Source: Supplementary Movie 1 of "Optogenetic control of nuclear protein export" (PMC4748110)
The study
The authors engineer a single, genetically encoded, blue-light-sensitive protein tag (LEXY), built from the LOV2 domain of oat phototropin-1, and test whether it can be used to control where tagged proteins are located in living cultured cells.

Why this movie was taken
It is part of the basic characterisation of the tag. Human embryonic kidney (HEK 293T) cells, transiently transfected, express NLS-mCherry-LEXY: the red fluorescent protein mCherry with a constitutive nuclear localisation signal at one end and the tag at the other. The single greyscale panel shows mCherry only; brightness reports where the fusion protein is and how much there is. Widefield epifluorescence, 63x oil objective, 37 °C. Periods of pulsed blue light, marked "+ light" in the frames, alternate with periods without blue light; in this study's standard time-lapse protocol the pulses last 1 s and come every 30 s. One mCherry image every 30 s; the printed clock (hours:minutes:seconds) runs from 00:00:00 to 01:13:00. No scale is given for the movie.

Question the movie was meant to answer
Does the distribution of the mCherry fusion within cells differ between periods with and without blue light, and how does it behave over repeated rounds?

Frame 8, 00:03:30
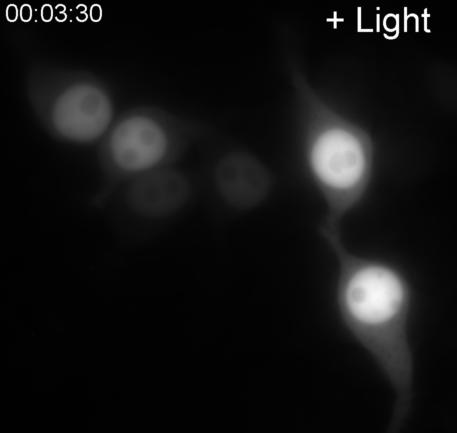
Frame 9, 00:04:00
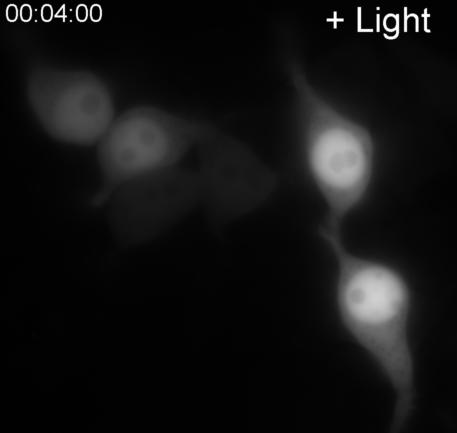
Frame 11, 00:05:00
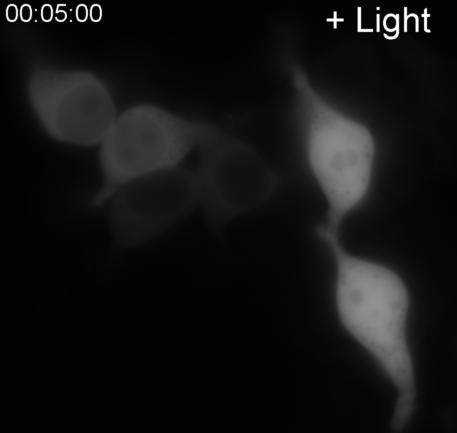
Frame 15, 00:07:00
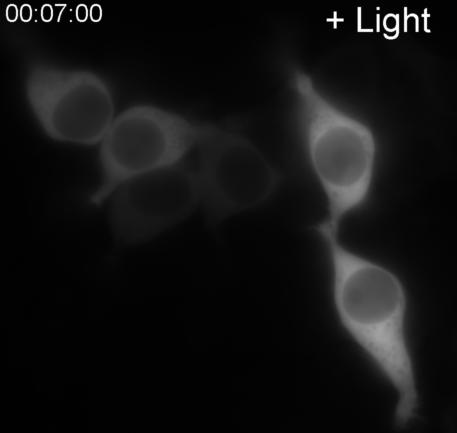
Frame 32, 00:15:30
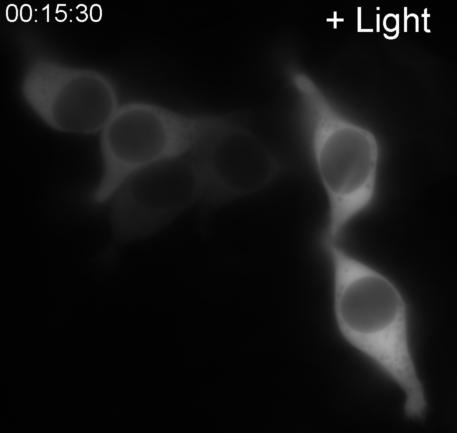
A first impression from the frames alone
Export slows in graded order of expression and repeats cell by cell. In both rounds the faintest nuclei fall below their cytoplasm first, the intermediate ones next and the two strongest last, by about half a minute to a minute. My earlier estimates of the time to lose half the removable signal were about 20 s, 40 to 45 s and 65 to 70 s. CRM1-dependent export needs CRM1 and RanGTP (established), so a large cargo load could saturate the route (inference). If so, the tag's apparent speed would depend on dose, and strong expression could compete with endogenous export cargo. Other readings are possible: the strong cells have a compact, spindle shape, and the ratio of nuclear to cytoplasmic volume, envelope area per nucleus or out-of-focus light could also set the rate. Six cells cannot separate these.

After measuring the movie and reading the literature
Brighter cells empty their nuclei more slowly
In the 15 evenly lit cells measured, those that made least of the light-controlled protein cleared it from the nucleus faster than those that made most, by up to about threefold, possibly because the export machinery is partly overloaded, which was not tested.

The tests that would settle the mechanism, changing CRM1 supply, adding a competing cargo and measuring 3D volumes, cannot be run on these movies. What follows separates what is seen from what is inferred.

Nuclear proteins with a leucine-rich export signal leave through CRM1 with RanGTP (established); LEXY exposes such a signal in blue light. In this HEK field, under the same pulses, 6 of 6 cells at 2 of 2 onsets clear the tag in order of brightness class: half-times of 24-32 s (faint pair), 48 s (middle) and 76-77 s (strong), then 22-24, 42-46 and 65-66 s. Starting signal spans about sixfold. Fluorescence is nearly conserved, nothing is clipped at onset, and ROI or gamma changes do not alter the class order. The faint cells are coarsely sampled.

Dim cells are also faster in 3 of 3 other movies. Three HeLa cells keep exact order over three onsets. In the dual-tag HEK movie 2 of 2 dim cells beat 4 of 4 bright ones, without grading overall (rho 0.37). Three confocal cells follow the order, but with unmatched light.

Partial saturation of the export route is the leading inference, at about even odds. In the two strongest cells the fractional rate about doubles as they empty, and 4 of 5 fitted cells agree, at about 0.8-1.0 per minute, when 40-60 units remain. In this movie saturable kinetics with per-cell capacity beat per-cell first-order rates with gradual activation.

Several measurements go the other way. In HeLa and the dual-tag movie the first-order model does equally well. When little cargo remains, dim cells are still faster. One law for all cells mispredicts the dimmest and the brightest. Every cell sped up in round 2, even where signal barely changed, and the strong cells were also slower to refill in the dark. The companion import tag is a mixed control: one dim cell imports slowest but exports fastest, whereas one bright cell is slow and one dim cell fast in both directions. Fixed differences between cells, including geometry, therefore remain a serious rival, and effects on endogenous cargo are untested.

In the parts read, the paper averages normalised traces (about 35 s) and does not relate speed to expression. Its Fig 2e shows that anchored LEXY blocks CRM1 export in an abundance-dependent way, and extra CRM1 moves NES reporters out of HEK nuclei (PMC7503480). What remains new is a cell-by-cell link between the tag's brightness and its own export speed: a practical caution, not a new principle.

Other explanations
Fixed cell properties (nuclear/cell volume, envelope or pore number, physiology of strong expressers), about 30% as main cause. For: per-cell first-order rates with activation fit HeLa and Movie 4 as well as saturation; common law fails for D, E, F; dark return in round 1 is also slower in E, F (4.5, 3.8 min) than A-D (2.3-3.3 min), fixed ROIs; in Movie 4 bright cell a is slow for both import (86 s) and export (55 s), and dim cell f is fast for both (54 and 37 s). Against: projected nuclear areas, 1961-2620 px, do not follow the order; dim cell e imports LINuS slowest of six (94 s) yet exports LEXY fastest (29 s); a constant rate does not give the better main-movie fit. The companion-tag control is thus mixed: 1 cell against, 2 for. Volume ratios untested, my cell outlines failed for A, B, D.
Gradual activation over successive pulses, about 12%, as cause of the acceleration: no help to a common rate (rms 0.120 both), clear help to per-cell rates (AIC -446 to -485). It cannot alone explain why cells differ.
Importin saturation or general transport overload, about 5%: slower dark return in E and F fits; not tested.
Optics, display scaling, clipping, about 2%: order survives the gamma and ROI tests, no clipping at onset.
Flavin-poor LOV2 in strong cells, about 1%: would leave a larger remainder; E 0.34, F 0.29 v D 0.43, C 0.56, although glare raises the dim values.

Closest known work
Nearest, opened: PMC4748110 itself. Same tag and cells; Fig 2e shows abundance-dependent block of CRM1 export by chromatin-anchored LEXY. It differs in being a steady state of a second cargo. Left as new: the soluble tag's own export rate falls with its own brightness, cell by cell.
PMC7503480 (opened, passages): in HEK293T most NES reporters stay nuclear alone and move out with YFP-CRM1, so CRM1 supply can limit export. It has no kinetics or dose curve.
PMC8387026 (opened, passages): iLEXY in embryos, half-time under 30 s; no rate-expression relation in those passages.
PMC11254768 (opened, passages): LEXY-based rate constants in U2OS by exponential fits; no expression dependence in those passages.
PMC4350430, PMC9686011, PMC6718587: abstract openings only.
Saturability of receptor-mediated transport is established knowledge.

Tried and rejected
Gamma, ROI size, clipping, bleaching: do not explain the order. One saturable law for all cells: fails out of sample for D, E, F, roughly right for A, B (50, 52 v 48 s). Saturation shape as a general finding: not supported in HeLa or Movie 4. Cell-area covariate: outlines failed. Round-2 dark return: A and E drifted out of fixed ROIs. A check half-times for HeLa onsets 80 and 112 used a plateau window running into the dark; redone in a check. All ten searches used; none gave a paper relating LEXY rate to expression.

